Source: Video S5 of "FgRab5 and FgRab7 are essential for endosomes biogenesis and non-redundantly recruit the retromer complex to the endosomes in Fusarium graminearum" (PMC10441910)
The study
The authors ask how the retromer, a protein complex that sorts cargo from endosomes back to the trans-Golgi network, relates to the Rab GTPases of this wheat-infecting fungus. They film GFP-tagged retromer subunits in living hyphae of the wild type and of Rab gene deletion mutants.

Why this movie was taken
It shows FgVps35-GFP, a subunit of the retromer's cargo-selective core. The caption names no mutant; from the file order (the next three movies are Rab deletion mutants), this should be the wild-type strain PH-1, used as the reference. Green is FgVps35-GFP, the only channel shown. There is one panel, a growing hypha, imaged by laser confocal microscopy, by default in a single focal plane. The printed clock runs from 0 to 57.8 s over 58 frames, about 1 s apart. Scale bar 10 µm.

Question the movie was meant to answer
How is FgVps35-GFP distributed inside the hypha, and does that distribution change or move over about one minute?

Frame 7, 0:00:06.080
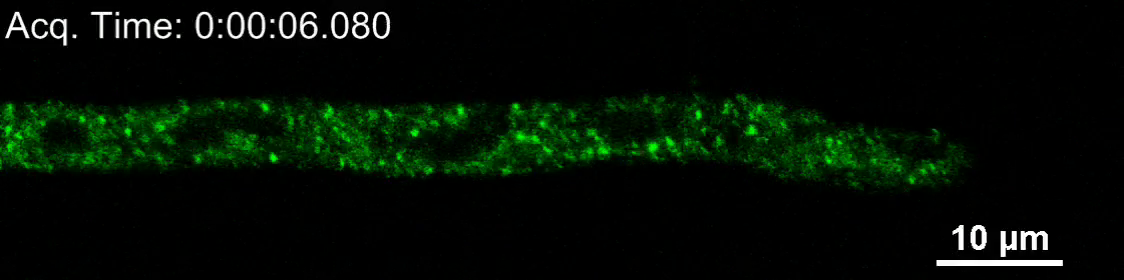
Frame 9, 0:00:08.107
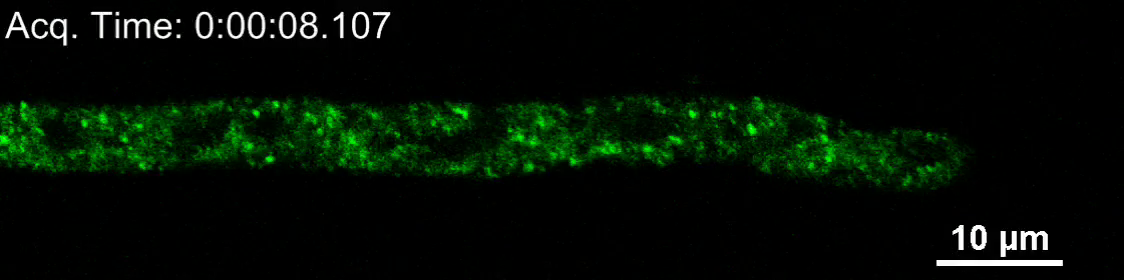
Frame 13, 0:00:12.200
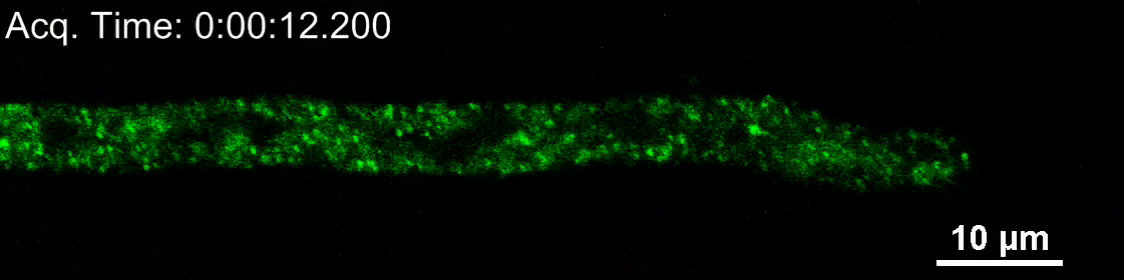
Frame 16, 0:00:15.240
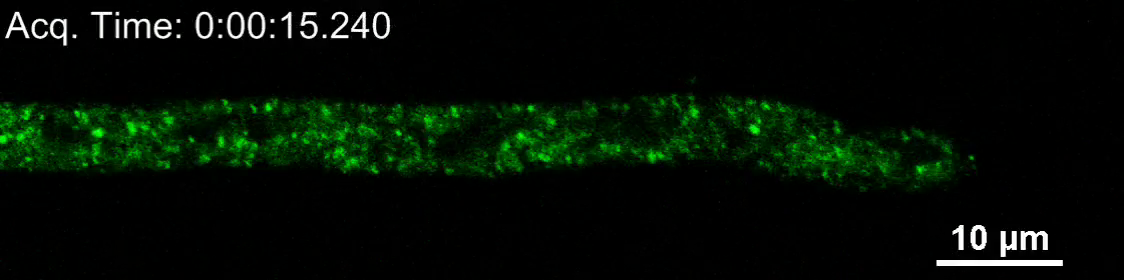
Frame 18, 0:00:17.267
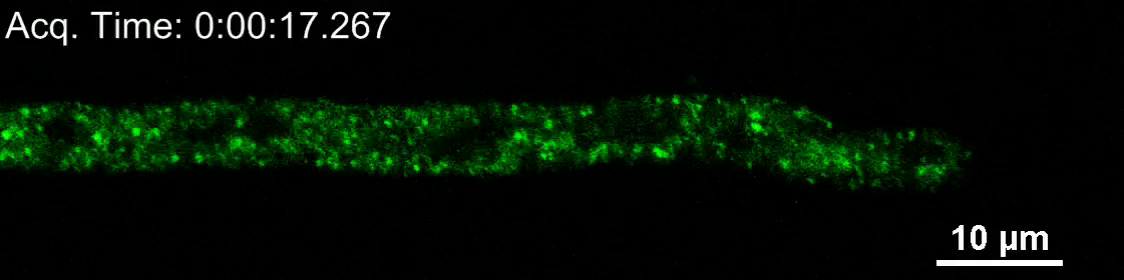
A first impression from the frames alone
One place beside the far-back compartment is emptied and reoccupied, then held for about 25 s. Seen in the close-ups: bodies occupy nearly the same place at about 3, 6, 8 and 11 to 17 s. The place is mostly haze from about 21 to 27 s, then a bright body or cluster is there in almost every frame shown from about 29 to 54 s, changing between compact, split and oblique forms within about 1 µm. The notes mention this flank only at 37 to 40 s. Inference: return to the same place after a gap suggests the location, not one organelle, does the holding, for example a membrane contact site, a cortical anchor or a microtubule end. Confinement in a narrow corner of cytoplasm could give the same recurrence.

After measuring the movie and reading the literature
A retromer hot spot dims, then stays lit
In one living fungal thread, a half-micrometre spot beside a dark compartment held bright retromer-labelled bodies, dimmed for roughly ten seconds, then stayed lit for about 25 seconds; a second spot in the same thread did the same, and what holds the bodies there is untested.

The tests that would name a cause, a vacuole or Rab7 marker, three-dimensional imaging and bleaching, cannot be run on this movie. One test came out against the finding: the gap is not significant by itself.

Retromer sits on endosomes and pulls cargo back from destruction. In this hypha its label forms bright bodies in a grainy haze between dark compartments. The first reader saw one place beside the rearmost compartment fill, empty and refill for about 25 s. The hold is real. A bright body lies within half a micrometre in 88% of frames 29-54, against 7.5% for cytoplasm overall. Three sites in this hypha are held this strongly. A shuffle that moves short blocks of time by up to 1.6 µm, roughly keeping the layout, yields 0.13 such sites on average and never more than one.

The emptying is softer. Occupancy falls to 25% in frames 21-28, but shuffling the site's own frames gives a gap as deep in 11% of trials. Bright peaks lie 0.6-0.9 µm tipward in frames 20 and 22, and doubling the window radius raises occupancy in frames 19-28 from 10% to 60%, against baselines of 8% and 26%. I infer a sideways step, but identity cannot be followed at one frame per second.

Nor is it unique. A second of the three sites passes the same on-off-on rule, as do three spots in ΔFgrab5A and five in ΔFgrab5B; none do in the Vps17 or ΔFgrab7 movies. The mutant texture has lower contrast, so these are not clean controls, but they argue against something special to this spot or to the wild type.

What holds the bodies is untested. Fig. 4A of the paper shows FgVps35-GFP puncta touching or wedged between FgRab7 rings, which GFP alone would not reveal. In Aspergillus, static endosomal specks lie beside vacuoles. So residence on slow late endosomes or vacuoles is the leading reading, at about even odds. Against it, held sites are not enriched near visible compartments (3 of 14), two bodies are present in 35% of late frames against a general 12%, and held spots persist in mutants said to lack detectable endosomes. Plain confinement and focal-plane wobble remain open.

That the location captures successive organelles is possible but unsupported. The paper reports no dwell times in the passages and six figures I examined. What is left is a small dwell record at two sites in one hypha, a modest case of known behaviour.

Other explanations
1. Confinement in a narrow corner of cytoplasm, no tether, about 25%. For: jitter, high haze, and the compartment shrinks late (about 5 to 2 µm² by a noisy segmentation). Against: no edge enrichment (3 of 14 sites); weak correlation with area (r = -0.33). Not excluded.
2. One body moving in and out of focus, about 15%. For: single plane. Against: bodies displaced sideways at the start of the gap; two-body frames.
3. The place captures successive endosomes (contact site, cortical anchor, microtubule end), about 7%. For: 2 of 3 held sites refill after a gap; two-body frames above background. Against: the gap is not significant for frame order (p = 0.11, and 0.06 at the second site) and a sideways step accounts for part of it; no body identity.
4. Chance crossings of mobile bodies, about 3%. For: 6 s and 10 s layout-preserving shuffles occasionally give one such site. Against: 3 real sites against a mean of at most 0.13.

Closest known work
Nearest: PMC2884189 (opened, keyword passages), Aspergillus: static or short-range endosomal specks, often next to vacuoles; Vps32 membrane aggregates often at junctions between vacuoles; static specks interpreted as late endosomes. Same: a held endosomal body near a vacuole. Differs: ESCRT-III and DidB, not retromer; no off-and-on record at one spot in the passages read.
PMC4686016 (opened), Magnaporthe: MoVps35-GFP puncta at or near the vacuolar membrane, in time-lapse, microtubule-dependent. Same protein; no return to one spot in the passages read.
PMC7814966 (opened): MoVps35 puncta line MoYpt7 (Rab7) vacuoles and endosomes and are called fast-moving; no dwell time in the passages read.
PMC5415202 (opened), Ustilago: static, corralled and processive endosome-related signals in kymographs; Rab7 mainly static.
PMC4148197 (opened): review of early endosome motility and pausing.
PMC8504969 (abstract only): yeast recycling coats on the endosome surface.
Left as new: only a dwell and off-and-on record for FgVps35-GFP at 2 sites in one hypha.

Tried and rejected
Drift, fading, saturation and repeated frames: none explains it.
My first claim that the other held sites lack a comparable dim phase was wrong: (697,111) is empty in frames 10-16 and passes the same on-off-on rule.
Hold/gap brightness ratio, 1.8, is ordinary: the upper-edge 90th percentile is 1.82, although the hold itself is among the brightest there.
Compartment segmentation leaked in frames 18-20 and 28, so its correlations are weak evidence.
A low-threshold on-off-on search gave 16 sites, high-threshold 3, and the a check version 2; the rule was written after seeing the finding.
First residence comparison left 8-19 px drift in two mutants; repeated with correction, residual 0.4 px at most.
Edge enrichment could not be tested in Vps17 (no dark area detected); in ΔFgrab5A held sites do lie near dark compartments (8 of 14, against 29% of area), but not in the main movie.

